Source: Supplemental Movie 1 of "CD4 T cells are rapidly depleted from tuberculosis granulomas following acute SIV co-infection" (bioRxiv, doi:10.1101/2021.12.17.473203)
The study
The authors infect rhesus macaques with Mycobacterium tuberculosis (H37Rv-mCardinal) in the lungs for 10-11 weeks. Half are then also given SIVmac239 intravenously, and lung granulomas from both groups are compared 14 days later.

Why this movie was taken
It belongs to the live imaging of granuloma explants. Granulomas were cut into 300 µm thick sections, stained with antibodies to CD4 (T cells), CD20 (B cells) and CD11b (myeloid cells), and imaged by confocal microscopy at 37°C for 1-2 hours. In the matching figure CD4 is cyan, CD20 green and CD11b purple; the movie probably uses the same colours. Cells were followed as spots and tracks in Imaris, and may be shown this way. The file includes a title card. The panel layout, which infection group each part shows, the frame interval and the scale are not known from the text.

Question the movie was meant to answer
Where are CD4 and CD20 cells within the granuloma, how do they move, and does SIV co-infection make any difference?

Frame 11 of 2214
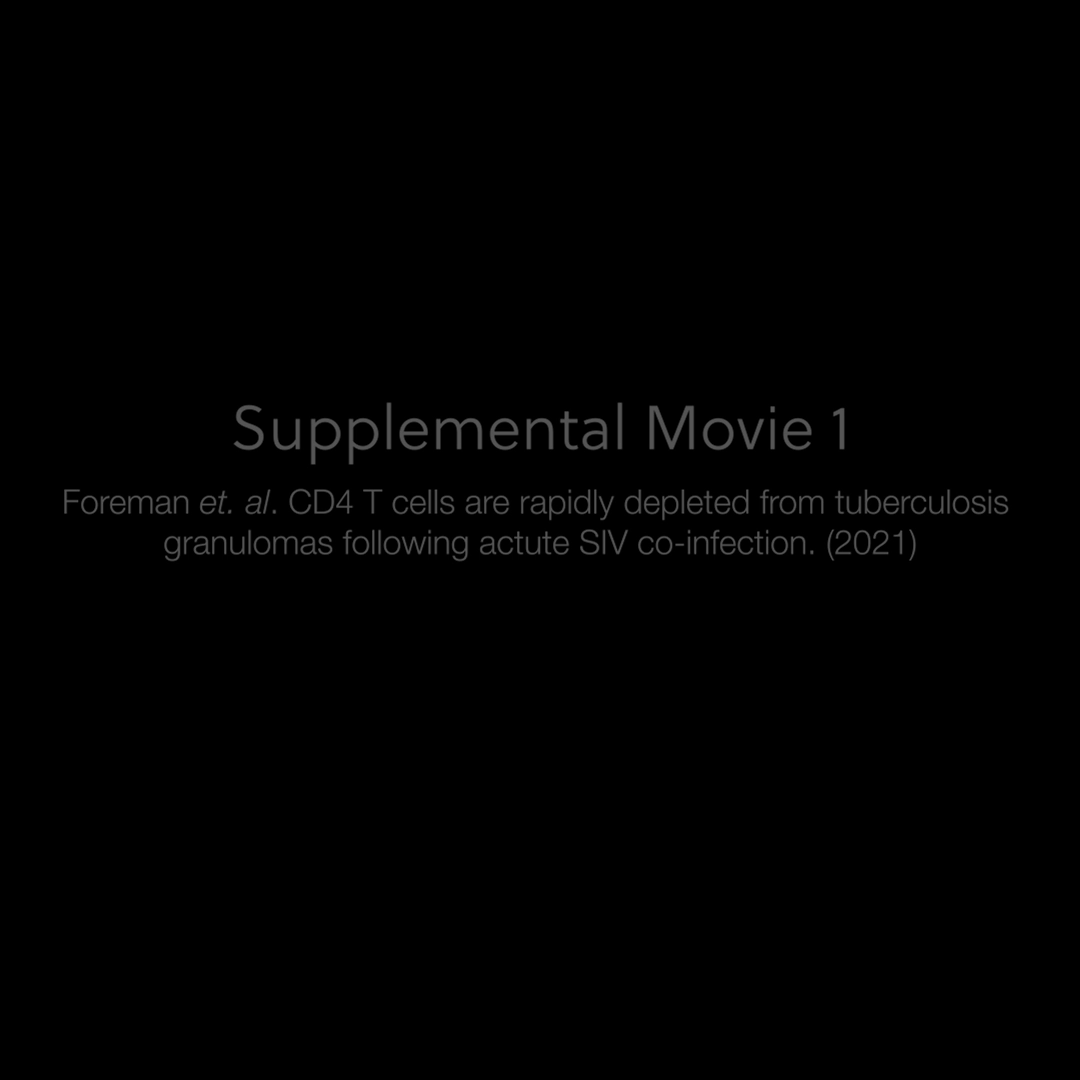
The tuberculosis granuloma is an immune structure that the macaque lung builds around *M. tuberculosis*. In granulomas generally, infected and activated macrophages and other myeloid cells form the core, often around necrotic debris, and a lymphocyte cuff surrounds them. CD4 T cells must crawl from this cuff to infected macrophages and recognise peptide on MHC class II; they then deliver help, including IFN-γ, that improves killing of the bacteria. CD20 B cells commonly gather in the cuff in follicle-like clusters.

SIV enters cells through CD4 and a co-receptor, usually CCR5, which many lung effector T cells carry. Two weeks after intravenous infection is near the usual peak of acute viraemia, so the virus could remove these T cells, alter their movement, or both. B cells lack CD4 and so offer a useful comparison in the same tissue. In the explants, antibodies to CD4, CD20 and CD11b should mark these populations, although some macaque myeloid cells also carry CD4, and cutting ends the supply of new cells from blood.

No tissue is visible yet: the frame holds only a title card, which states the authors' conclusion that CD4 T cells are rapidly depleted. The granuloma's state, and any motility, remain to be seen.

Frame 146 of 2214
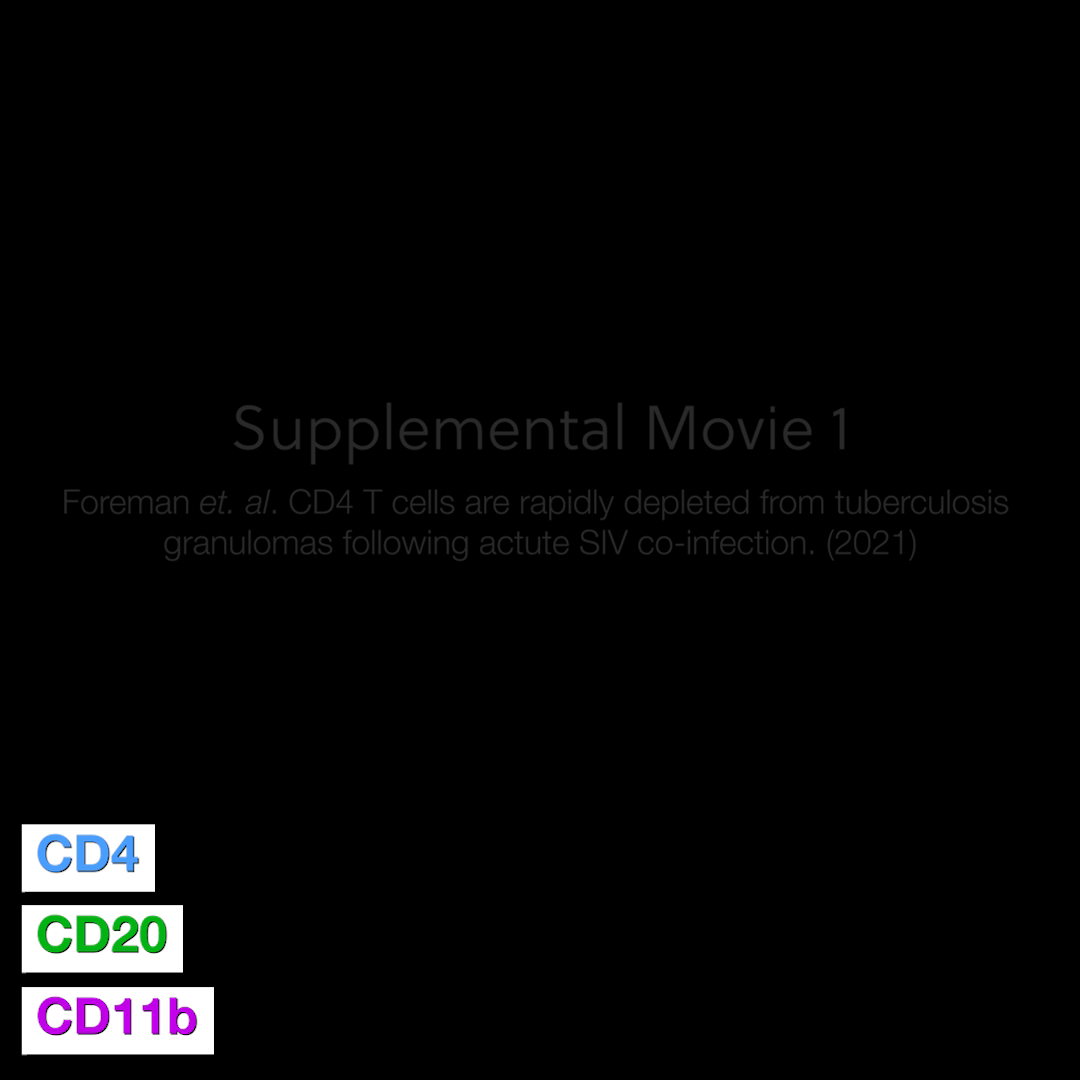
The granuloma itself is still not in view, so nothing can yet be said about its cells' positions or movement. The marker key now confirms that CD4, CD20 and CD11b are the three populations to be compared; it does not list the mCardinal bacteria, so closeness to *M. tuberculosis* may have to be inferred from the myeloid regions.

Each marker sets a limit on what will follow. CD11b, the αM integrin chain, is carried by neutrophils, monocytes and many macrophages, so it maps the myeloid compartment without separating these types. CD20 is lost as B cells become plasma cells, so antibody-secreting cells will mostly be missed. SIV Nef pulls CD4 off the surface of infected cells, so a missing CD4 signal could mean a dead cell or a living infected one. Because usually only a minority of CD4 T cells are productively infected, a broad loss would more probably reflect depletion.

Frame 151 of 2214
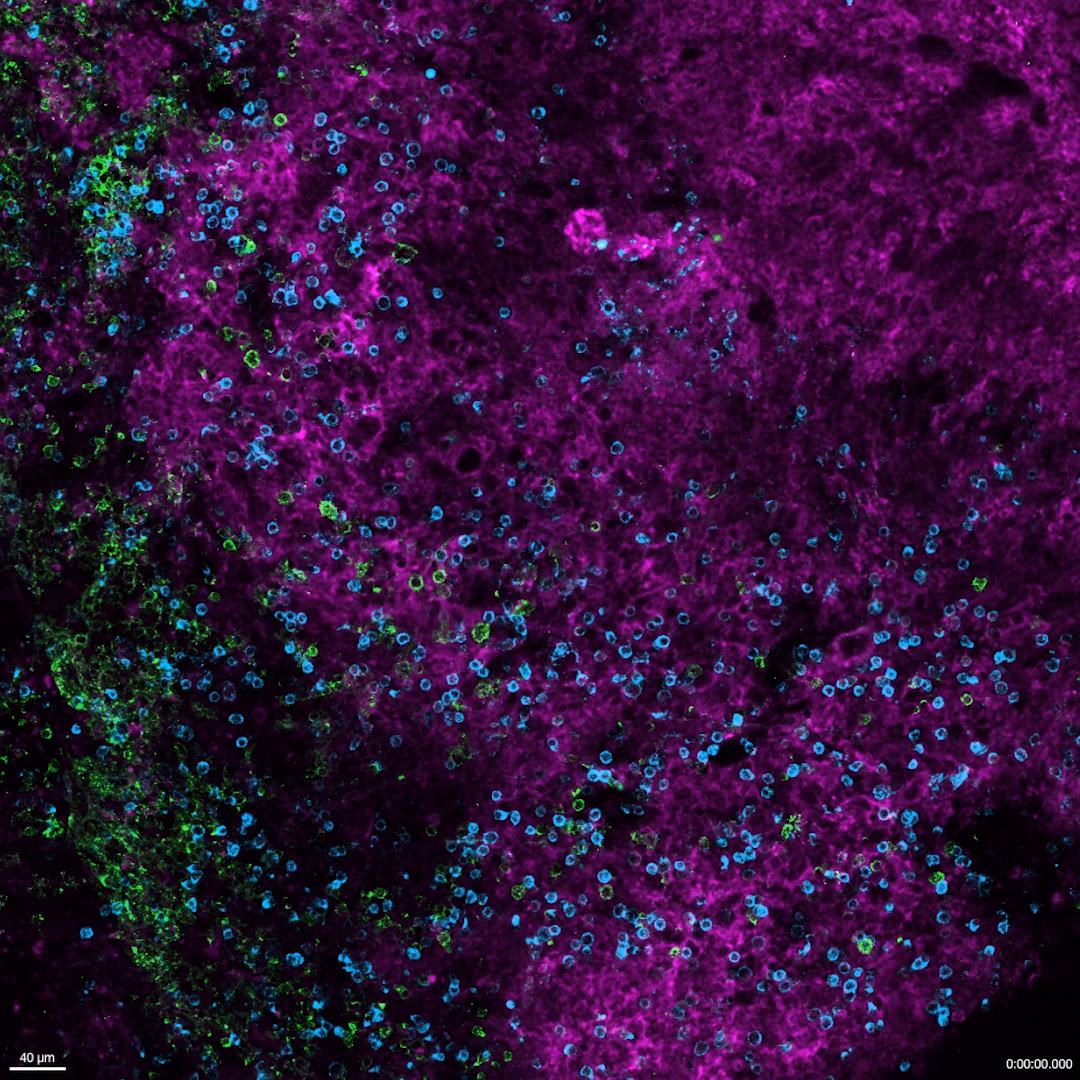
The granuloma keeps its immune cells in partly separate zones, and this first view at time zero shows how far the T cells reach. CD20 B cells are packed into a band along the outer side of the CD11b-rich tissue, as expected of a lymphocyte cuff, with only scattered B cells deeper in. CD4 cells mix with the B cells but also spread well into the myeloid region. Most are small, round and ringed by surface CD4, about 8 µm across by the scale bar, so they are probably T cells rather than CD4-bearing macrophages.

Their entry is uneven: one broad myeloid area, probably toward the core, holds almost none. CD11b staining there is diffuse, with few clear cell outlines, so it may be densely packed or necrotic. T cells may be excluded from it, or may die there.

CD4 cells are plentiful here, but no label gives the SIV status, and motility cannot yet be judged.

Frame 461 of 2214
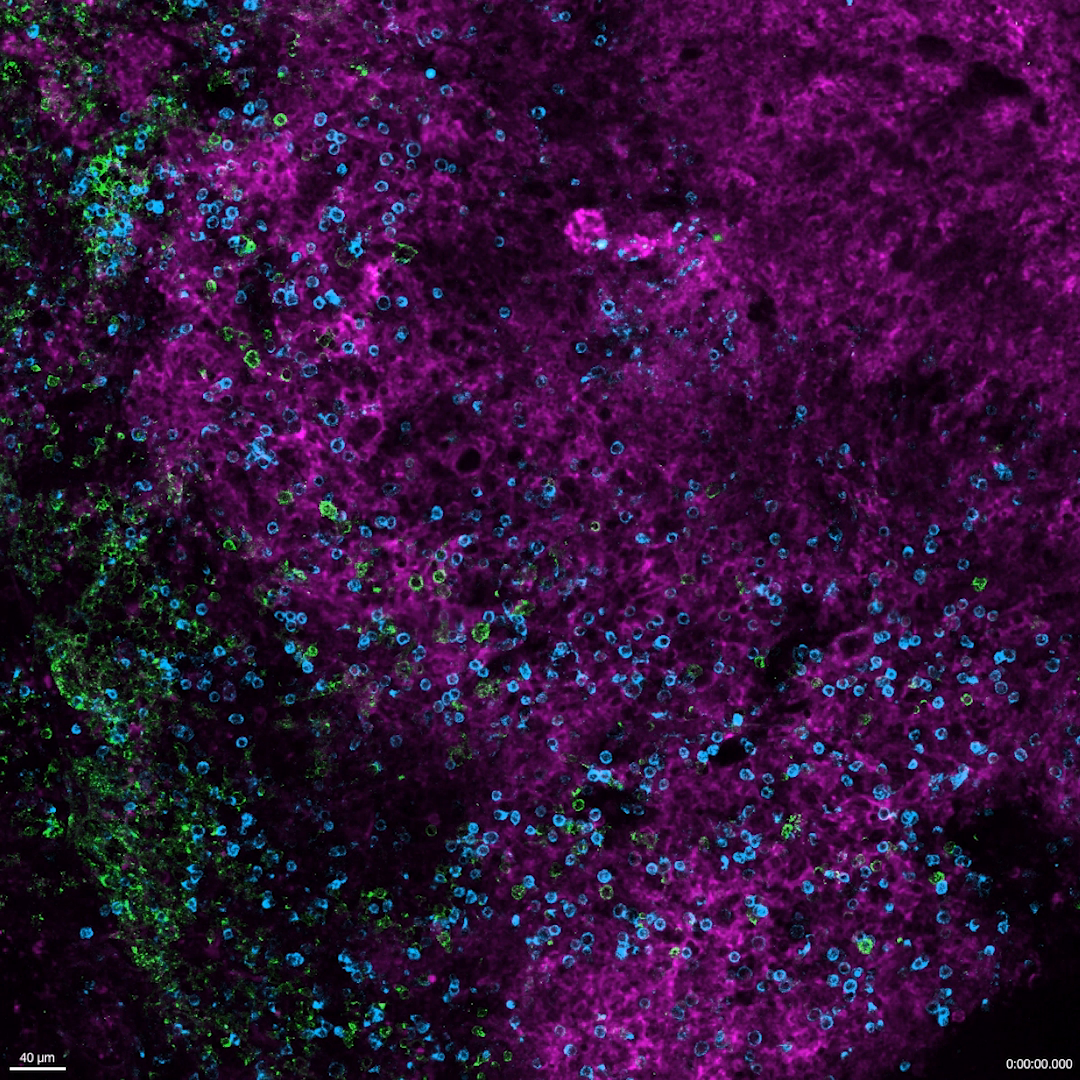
The granuloma's cells have not moved, because the clock stays at zero and the movie holds a single time point, so this says nothing about motility. What is new is the labelling: this is *M. tuberculosis* infection without SIV, so the plentiful CD4 cells are the baseline for judging depletion.

The region labels also correct my reading. The CD20-rich band I called the cuff is marked GrALT, granuloma-associated lymphoid tissue, while the cuff is the CD11b-rich tissue crowded with CD4 cells. In other work, such B-cell clusters are organised partly by CXCL13 acting on CXCR5, which can also draw in follicular helper-like T cells. The CD4 cells among the B cells here may include some, whereas those in the cuff are better placed to meet macrophages.

The area nearly empty of CD4 cells is confirmed as core. Even without SIV, then, few T cells are found there, so sparse CD4 cells in a core would not by themselves indicate viral depletion.

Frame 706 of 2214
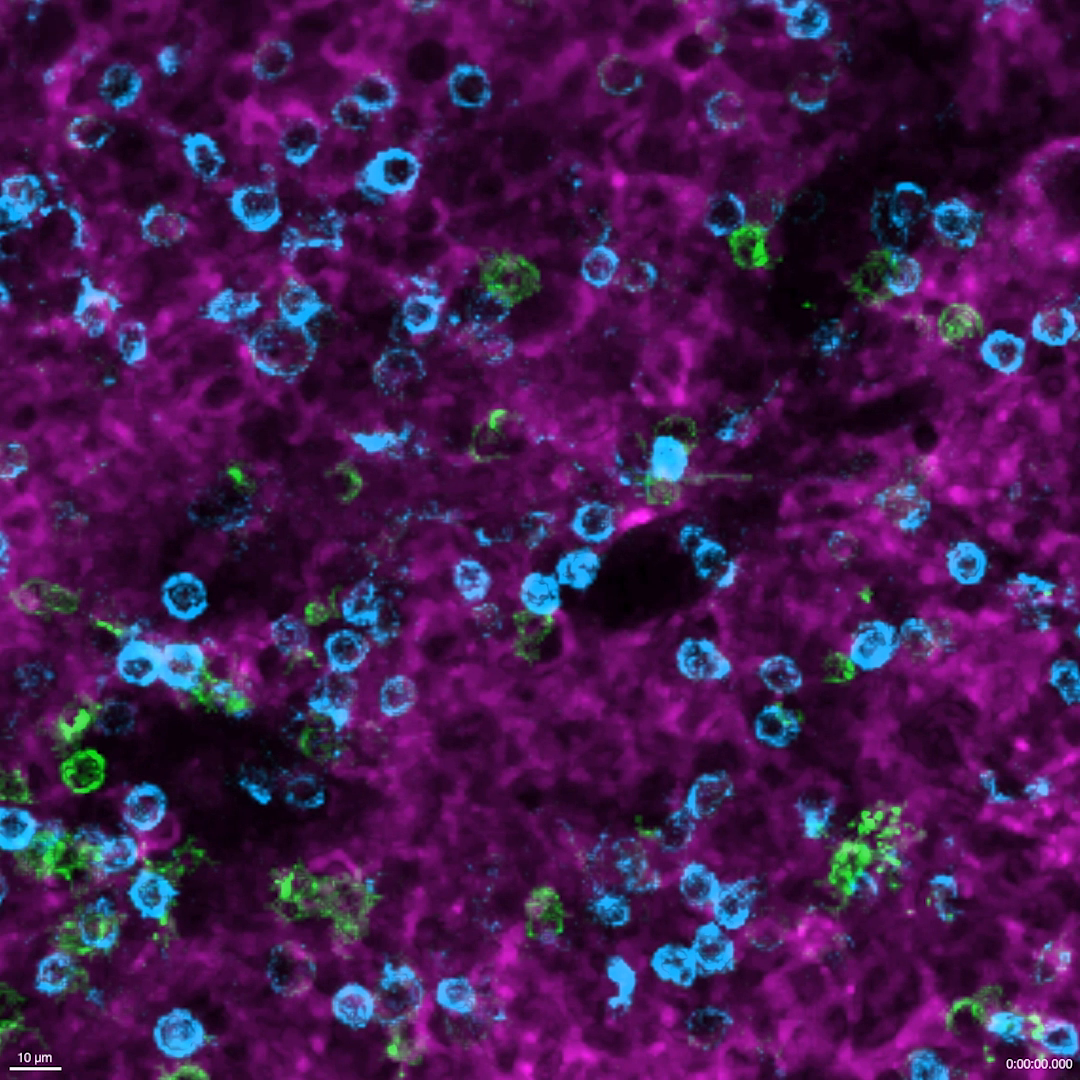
The granuloma is still at time zero, so no cell has moved; the view has closed in on the cuff, where CD4 cells lie embedded among myeloid cells. CD11b forms a nearly continuous mesh around them, so many CD4 cells appear to touch a myeloid membrane. That is the closeness T cells need to scan MHC class II, although touching does not show that they are recognising antigen.

The finer scale supports the T-cell reading: most CD4 rings are about 8-9 µm across. A few are larger and fainter, and could be activated blasts or CD4-bearing macrophages. Most are round, with only some elongated or irregular. Crawling T cells usually stretch out, so many may be paused, but one still image cannot settle this.

B cells are fewer here, some beside CD4 cells. One CD20 patch is broken into beads, possibly a dying B cell or its fragments. Several CD4 cells border an unstained gap about 25 µm long, perhaps a small vessel or a tissue void.

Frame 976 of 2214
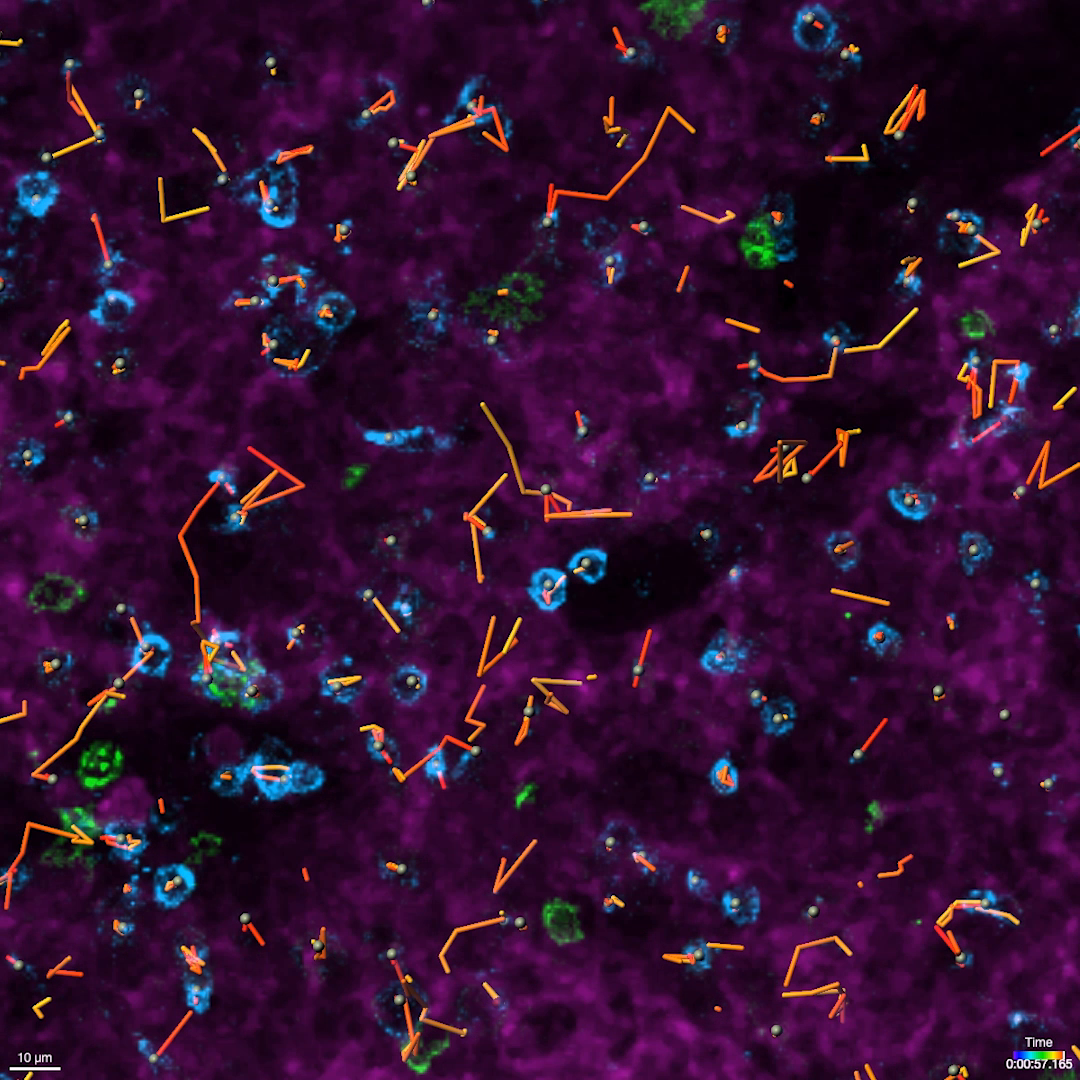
CD4 cells in this SIV-free cuff are now seen to be moving, but unevenly, which supports the earlier guess that many were paused. Most spots carry only short, tangled tracks, and the pair beside the unstained gap stays put throughout. A minority travel 30-40 µm through the myeloid mesh in no shared direction; one compact cell leaves a cluster of CD4 and B cells and crawls nearly 30 µm in about four images. That mix fits local searching, with stops where adhesion, crowding or antigen contact may hold cells.

One strongly stained CD4 cell stays pressed against a B cell above the gap for about 34 images, shifts a few µm away, returns, and is gone by about image 47. Such a long contact could carry help to the B cell, but no signalling is reported. That B cell stays put, whereas beside the dark area another is drawn up to about 14 µm from its neighbour on a thin CD20-positive strand, then leaves view.

The clock advances one unit per new image, so it probably counts images, not seconds. CD11b dims early and then waxes and wanes, while CD4 staining dims later; bleaching or focal change could cause this without CD4 cell loss. Sharp zigzags may be tracking errors.

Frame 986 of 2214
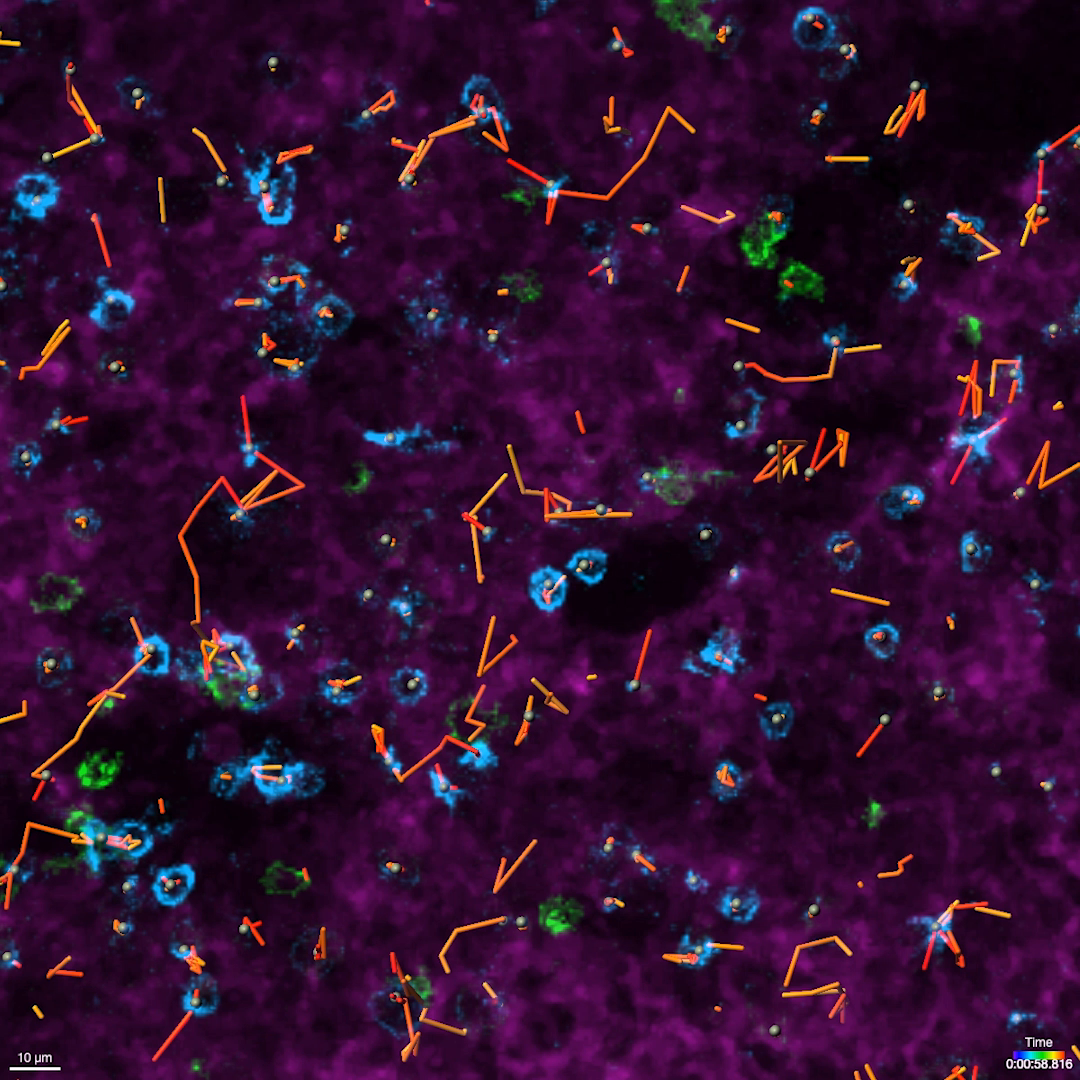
CD4 cells in this SIV-free cuff still behave as two groups over a single imaging step. Many, including the pair beside the unstained gap, keep their place and ring shape, while a minority shift by up to roughly a cell diameter, turn irregular or send out short processes. The CD11b mesh and the still cells hold position, so tissue drift cannot explain this. It fits amoeboid crawling, in which T cells deform through gaps between myeloid cells, probably by actin-driven protrusion. Shape is not a sure guide, though: one elongated CD4 cell does not move.

A CD20 cell appears next to the B cell in the dark area, close to where a B cell earlier pulled away and left view, so a B cell probably crawled back into the imaged depth. The B cell near the gap, with its trailing CD20 streak, also becomes visible again, but it had held that place since the start and only faded for a few images; a small change in imaged depth or staining signal explains it better than arrival. Other CD20 patches shrink or vanish, and these two cases show that such changes need not mean movement. One step cannot show whether CD4 cells touching these B cells are exchanging help.

